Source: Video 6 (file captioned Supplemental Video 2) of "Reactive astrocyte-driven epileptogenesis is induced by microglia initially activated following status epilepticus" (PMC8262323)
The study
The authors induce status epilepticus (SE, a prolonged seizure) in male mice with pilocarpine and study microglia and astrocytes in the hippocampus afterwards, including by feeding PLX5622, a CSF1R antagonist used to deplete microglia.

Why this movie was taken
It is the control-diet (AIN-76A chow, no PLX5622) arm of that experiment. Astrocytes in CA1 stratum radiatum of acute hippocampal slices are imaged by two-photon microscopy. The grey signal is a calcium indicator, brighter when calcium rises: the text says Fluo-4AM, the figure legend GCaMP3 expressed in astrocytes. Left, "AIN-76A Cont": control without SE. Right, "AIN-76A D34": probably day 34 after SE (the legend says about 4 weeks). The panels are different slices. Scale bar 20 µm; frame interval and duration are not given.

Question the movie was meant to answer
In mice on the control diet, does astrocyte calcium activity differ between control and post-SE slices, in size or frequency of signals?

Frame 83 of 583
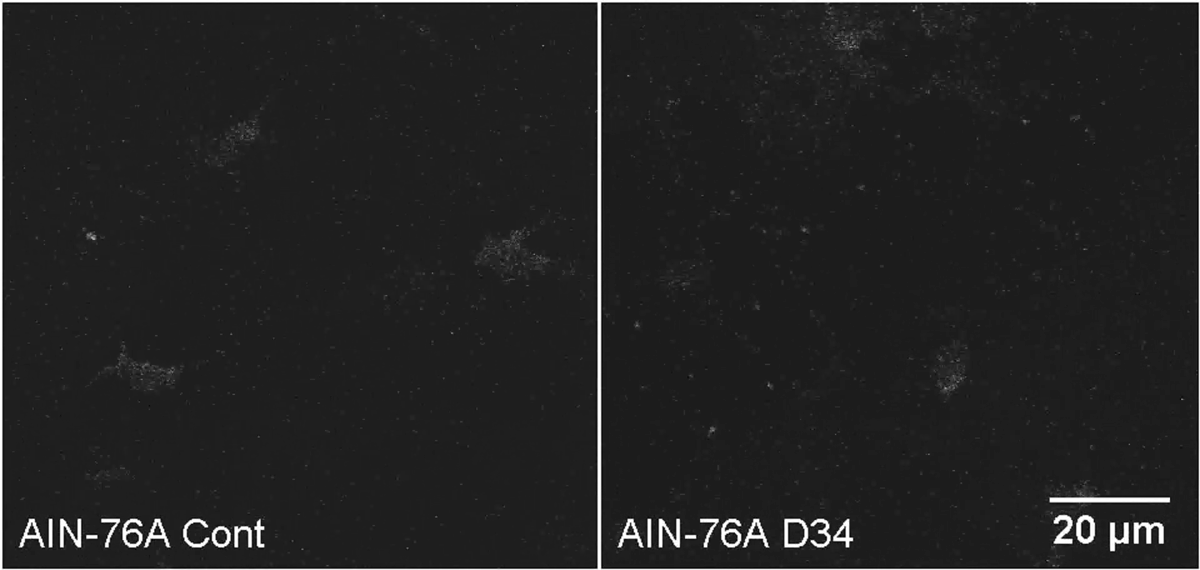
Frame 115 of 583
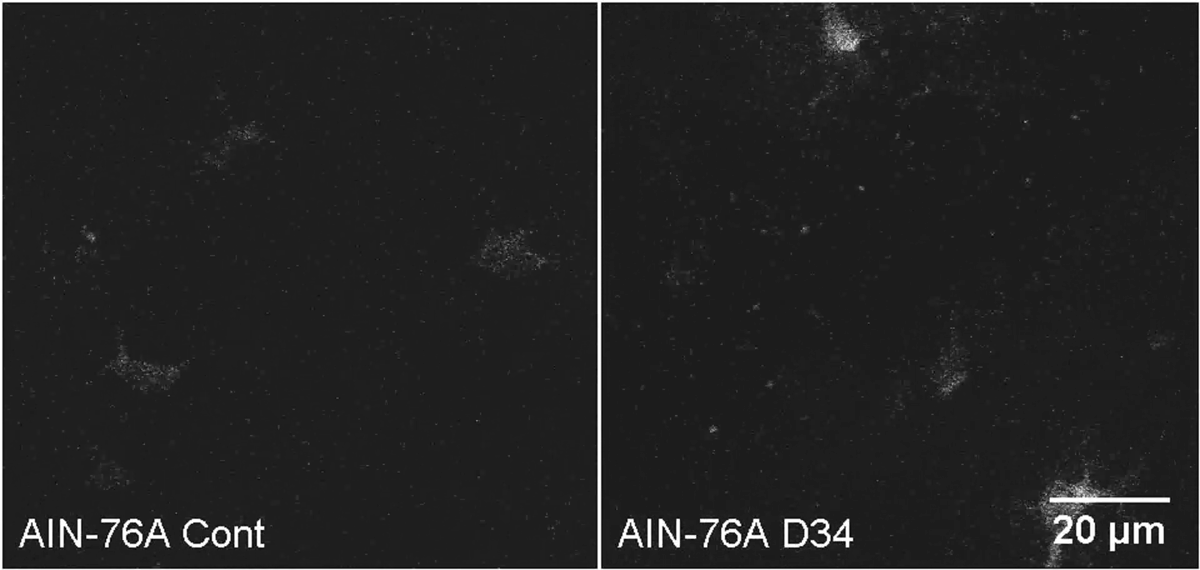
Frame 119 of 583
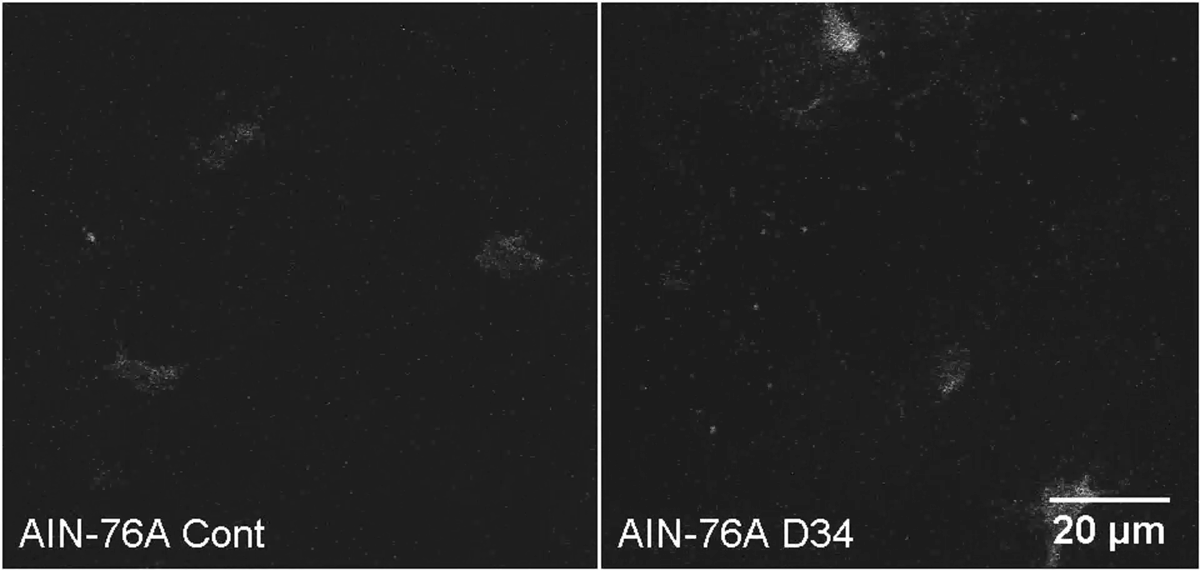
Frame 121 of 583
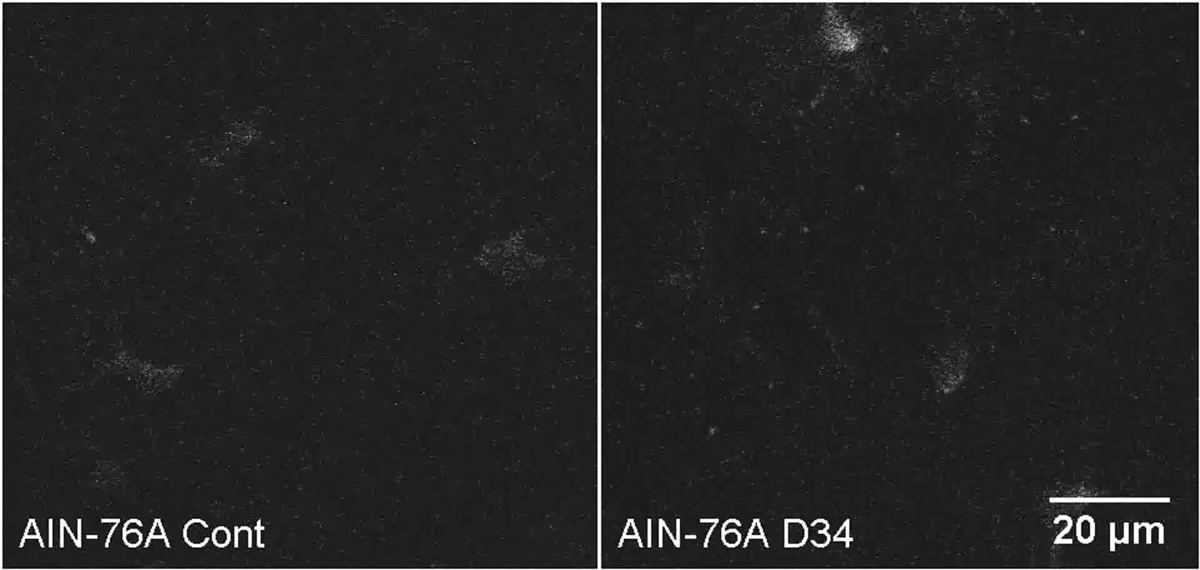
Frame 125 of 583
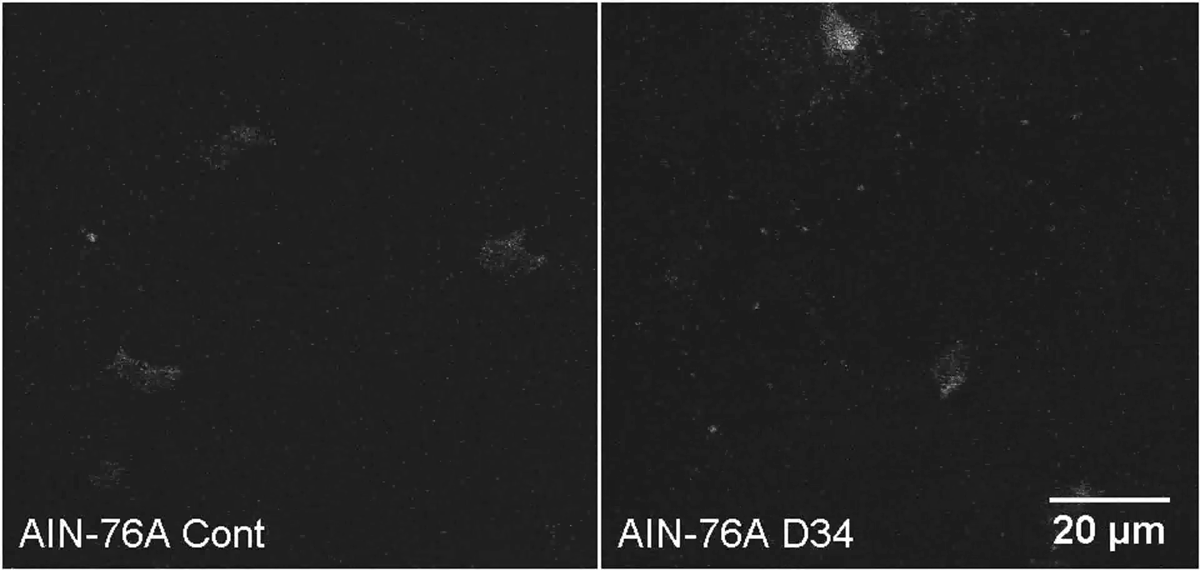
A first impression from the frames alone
Near-clockwork somatic calcium rhythm in one post-SE astrocyte. Seen: eight somatic transients peak near frames 41, 116, 192, 262, 335, 406, 482 and 558. The seven intervals are 75, 76, 70, 73, 71, 76 and 76, so the mean is about 74 and the spread about 2.5 frames (roughly 3-4%). Established: spontaneous astrocyte calcium spiking is usually irregular, because IP3-receptor release starts from random local openings, so interval spread is normally a substantial part of the mean. Inference: this cell behaves more like a deterministic relaxation oscillator (store refilling to a threshold, or strong tonic IP3 drive) than like random firing. The rhythm continues whether or not its neighbours fire. If SE moves some astrocytes into a tonic-drive oscillatory regime, interval regularity would be a separate readout from event size or frequency.

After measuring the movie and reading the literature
One brain support cell pulses like a clock
In a mouse brain slice taken about a month after a prolonged seizure, one astrocyte-like cell lit up with calcium eight times at almost equal intervals, more regularly than any other repeatedly firing site found in six movies, and nothing shows that the seizure caused it.

Astrocytes in slices usually show scattered calcium events. The first reader noticed one cell at the top edge of the post-seizure panel that seemed to keep time. It does: eight large somatic events, none missed or added, at intervals of 75, 76, 69, 74, 72, 75 and 76 frames. Half-rise timing agrees: mean 74.1, SD 2.7, CV 0.036. Events dim from 23 to 13 grey levels while the period holds.

What is untested comes first. No drug was applied to this cell, so store refilling and tonic IP3 drive cannot be told apart. Control cells gave only four trains of five or more events, so regularity cannot be compared between control and post-seizure slices. Seven intervals cannot separate an outside clock from intrinsic recovery.

Equipment is an unlikely cause. The encoder pattern repeats every 120 frames, not 74, and no frames are duplicated. Power at the period sits in this soma and its process; two isolated blocks elsewhere, one in the bottom-right cell and one over lettering, also pass a low threshold. Focus and perfusion were not measured. The bottom-right cell is irregular (CV 0.38) and not locked to this one, although its first two events coincide with it and seven events cannot exclude weak coupling. A driver beyond the field remains possible: in the last cycle a process fired about eight frames before the soma.

This is the most regular of 24 trains with at least five events in six movies. One of the 24 is its own process; the other 22 have CV 0.25 or more. These are image sites rather than verified cells, and detector errors inflate CV. Random triggering after a dead time rarely gives this spread unless most of the interval is dead time, so "recovery-limited oscillator" fairly describes the timing, with slow ramps before some events as a caution.

The link to seizures is not supported. None of 14 other untreated post-seizure trains is comparably regular, and the only other regular run of five events is in a no-seizure slice of the PLX5622 movie (CV 0.09).

The source paper measures amplitude, frequency and duration, not intervals, and no Fig 5F trace shows this train. The nearest work, on cultured astrocytes and a model, already describes regular spiking when intervals approach recovery time. What remains is regularity at a long interval in one acute-slice cell. Seconds are inferred: no frame interval is given.

Verdict: a real, well-measured single-cell case of a known kind.

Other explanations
1. Driven by a periodic source outside the field, or by its own process: about 15%. For: soma clipped by the edge; process leads once, in cycle 8. Against: no visible periodic neighbour.
2. Chance, the best of many irregular trains: about 5%. Gamma process, per train: 1.2e-4 at CV 0.2, 0.6% at CV 0.1. Times 24 trains that is about 0.3% and 14%, so selection fails for ordinary irregular firing but not for a cell that is already fairly regular; a dead time of 60 frames gives about 5% over 24 trains.
3. Instrument, perfusion, focus or encoding cycle: about 3%. The encoder pattern is 120 frames and the period is not field-wide. No perfusion or stage log; focus not measured separately.
4. Cell is not an astrocyte: about 15%, compatible with the timing explanation. Text says Fluo-4AM, legend says GCaMP3; no marker imaged. For astrocyte: a process-bearing shape and slow events.
5. SE-induced tonic-drive oscillatory regime: about 5%, overlapping the timing explanation. Not testable here, and the counts lean against it as a common post-SE state (0 of 14 other untreated post-SE trains; one partial run in a control).

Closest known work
Nearest: PMC2917103 (opened): unstimulated cultured astrocytes; interval SD rises with mean with slope 1 and recovery about 20 s; regular spiking is described when intervals approach recovery time, and coherence resonance can give near-regular trains. Same: a regular end of astrocyte spiking. Left as new: one acute-slice cell regular at a long interval (74 frames, perhaps 76 s), where that line would predict an SD of roughly 55 s (my inference).
PMC5648524 (opened): a rhythmic subgroup of brainstem astrocytes. Differs: culture, respiratory network, about 5 cycles/min, network CV about 33%.
PMC6277884 (opened): kindled rat hippocampus, slow transients 0.98 versus 0.79/min. Same tissue and rate range; no interval regularity in the passages found.
PMC10572460 (opened): PTZ-kindled hippocampus, more prolonged transients; no interval regularity in the passages found.
PMC3893197 (opened): striatal slow mGluR5/IP3 oscillations; rate and synchrony, no interval CV found.
PMC7957061 and PMC4133161 (abstracts only): models of rhythmic astrocyte Ca2+ and of stochastic Ca2+ oscillation in muscle.

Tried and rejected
Block-wise power for a shared cycle: confined to this cell and its process, apart from one block in the bottom-right cell and one over lettering. Registration drift: slow by eye. Duplicate and encoder check: 120-frame pattern only. Interval and duration correlations to separate clock from renewal: uninformative with seven intervals. Automated event finder: recovers this cell, but low-amplitude trains are noisy, sites can share a cell, and several three-event trains reach CV 0.00-0.05 by having only two intervals (including the mid post-SE cell at 142, 260, 384), so only trains of >=5 events were compared. Not run, no calls left: hand-curated somatic trains per cell.

